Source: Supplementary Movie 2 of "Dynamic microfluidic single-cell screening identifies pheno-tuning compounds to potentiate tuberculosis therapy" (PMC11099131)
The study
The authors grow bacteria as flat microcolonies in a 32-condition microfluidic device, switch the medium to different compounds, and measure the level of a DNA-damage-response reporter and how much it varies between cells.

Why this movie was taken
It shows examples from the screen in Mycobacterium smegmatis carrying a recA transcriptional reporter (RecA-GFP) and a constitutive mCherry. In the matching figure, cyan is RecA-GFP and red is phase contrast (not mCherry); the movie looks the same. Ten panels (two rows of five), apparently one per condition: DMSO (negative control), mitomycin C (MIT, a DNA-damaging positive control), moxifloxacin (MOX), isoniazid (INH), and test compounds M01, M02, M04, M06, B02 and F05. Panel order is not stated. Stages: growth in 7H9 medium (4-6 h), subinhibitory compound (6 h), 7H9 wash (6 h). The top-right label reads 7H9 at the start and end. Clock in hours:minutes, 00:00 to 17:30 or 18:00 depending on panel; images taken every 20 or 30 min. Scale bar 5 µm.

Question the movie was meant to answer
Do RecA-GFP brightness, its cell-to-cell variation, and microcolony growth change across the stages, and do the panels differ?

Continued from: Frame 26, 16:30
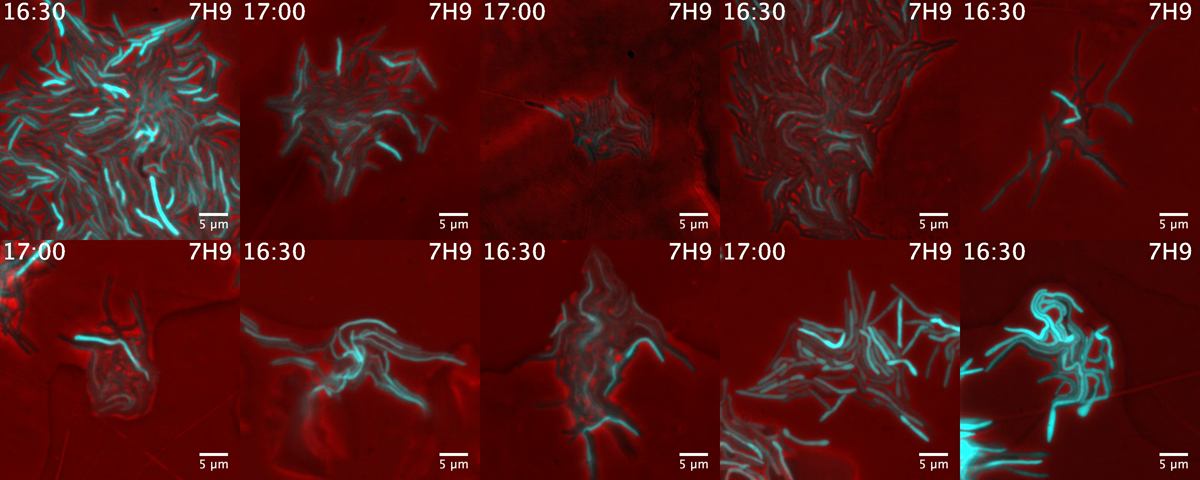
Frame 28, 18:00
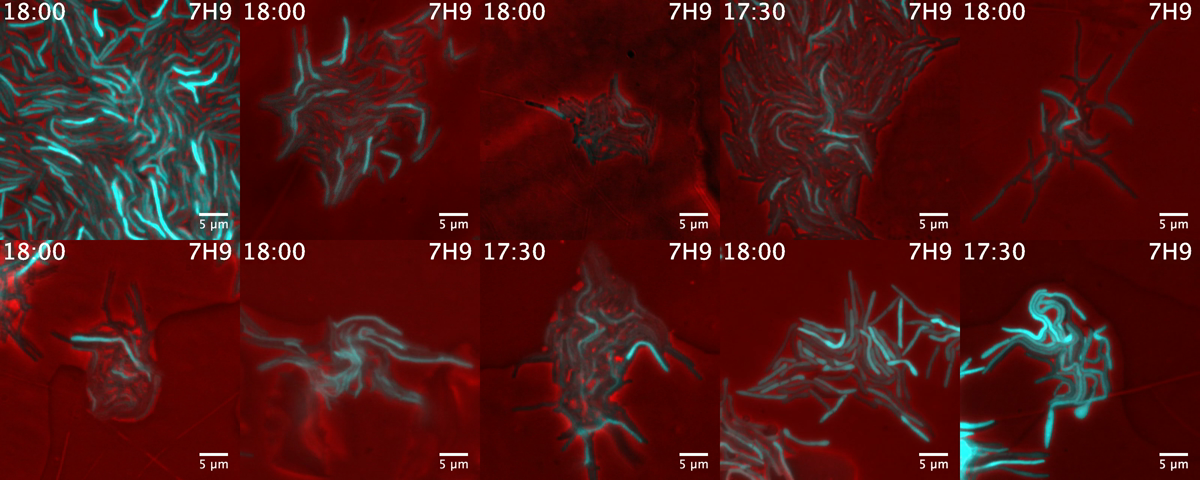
Drug-free cells' ordinary level of RecA-GFP has drifted upward, so the DMSO baseline is not constant. The dim majority has brightened since about 14:00 and by 18:00 many rods show moderate signal, though the brightest are no brighter than the lit founders. This could reflect crowding stress as the microcolony fills the view; haze from packed neighbours, focus or exposure may add to it. Selective bursts continue on top: lower and right-hand rods brighten strongly while the central knot loses its distinct signal. The long bright rod still shows no division, but its end has left the view.

M04's angled cell drops sharply by 17:30, approaching its relatives' level. It has roughly doubled in length since 12:00, so growth dilutes its GFP once synthesis stops.

In M02 a bent edge cell brightens as a lower rod dims, again pointing to local control. INH cells have multiplied into a large, unevenly lit microcolony. F05 keeps two lengthening, weakly lit cells in an otherwise nearly static group.

Mitomycin cells dim only slightly since 16:30, their stub and swollen tip still growing. Moxifloxacin cells do not expand, and their typical signal is now about half its level at 11:00. Washout has therefore lowered one response without restoring growth, and left the other high.

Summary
*M. smegmatis* cells grow from their poles. When DNA breaks or replication stalls, they raise *recA* expression through SOS and PafBC; *recA* has a promoter for each (PMC11804915). Before any drug, bursts occurred in single cells and faded within an hour or two, faster than growth alone would dilute them, so the reporter is probably also turned over. Under DMSO bursts continued among dividing cells, and the dim majority brightened late as the cells filled the view.

Mitomycin cells brightened together from about 05:30 and moxifloxacin cells from about 07:00, probably because crosslinks and trapped gyrase disrupted replication in most cells. Mitomycin cells became looping filaments that kept brightening after washout until about 14:00 and were still bright at 17:30. Moxifloxacin cells peaked near 11:00, then faded unevenly, typically by about half, without regrowth.

M06 and M02 microcolonies rose as a whole under their compounds, peaked around 11:00 to 12:00 and declined. M04 and M01 brightened in several cells under the drug, and each then kept one very bright cell. Isoniazid cells barely expanded and their signal sank, then both recovered. B02 cells kept multiplying with patchy signal. F05 cells grew under the drug, then became nearly static.

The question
RecA-GFP, its spread and growth all change, and the panels differ; the movie answers this partly. Colony-wide induction by moxifloxacin and mitomycin is clear (07:30 to 11:00; 06:00 to 10:00), with wider differences between siblings in moxifloxacin after washout. The growth contrast is also clear: DMSO expands throughout, isoniazid pauses and recovers from about 11:30 (12:00, 14:30, 18:00), moxifloxacin cells stop, and mitomycin filaments lengthen without obvious division.

For the test compounds, the shared rises in M06 (05:00 to 12:00) and M02 (05:00 to 11:00) go beyond DMSO's scattered bursts, and M01 (07:00 to 09:00) and M04 (08:00 to 11:30) rise more modestly. B02 and F05 show no lasting shared rise. The long-lit single cells in M01 and M04 could be chance bursts. Each condition shows essentially one field, with different starting sizes, unsynchronised clocks and defocused periods, so cell-to-cell variation needs measurement across many microcolonies.

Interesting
1. Damage responses outlast the drugs in different ways. Mitomycin cells keep rising for hours after washout, which needs continued synthesis. Moxifloxacin siblings diverge, some fading with little growth while others brighten (12:30 to 13:30); the brighter cells may retain breaks, and the fading ones may repair, degrade GFP or leak. The divergence is clear, its cause uncertain. Test with a viability dye, a break marker and a measured GFP half-life, following each cell to regrowth or death.

2. Growth arrest and *recA* induction can separate. Isoniazid cells stop with falling signal, then regrow almost fourfold in area from 12:00 to 18:00. F05 cells grow during exposure but are nearly static and mostly dim from 12:00, with a few lengthening by 17:00. F05 may act away from DNA, kill cells, or block the expression needed to report damage. One F05 cell holds a constant signal for six hours, so bleaching is probably slight, and that cell may be inert. I am fairly sure of the arrest, not its cause. Test with replicate microcolonies, plating for survivors, and constitutive and inducible reporters.

3. A drug-free DMSO cell stayed very bright and lengthened from about 8 to 11 µm without visible division (14:30 to 16:30). Chance damage may block division. I am fairly sure of the lengthening, less of the cause. Test with septum and replisome markers in wild-type, *lexA*-noncleavable and *pafBC* mutant cells.

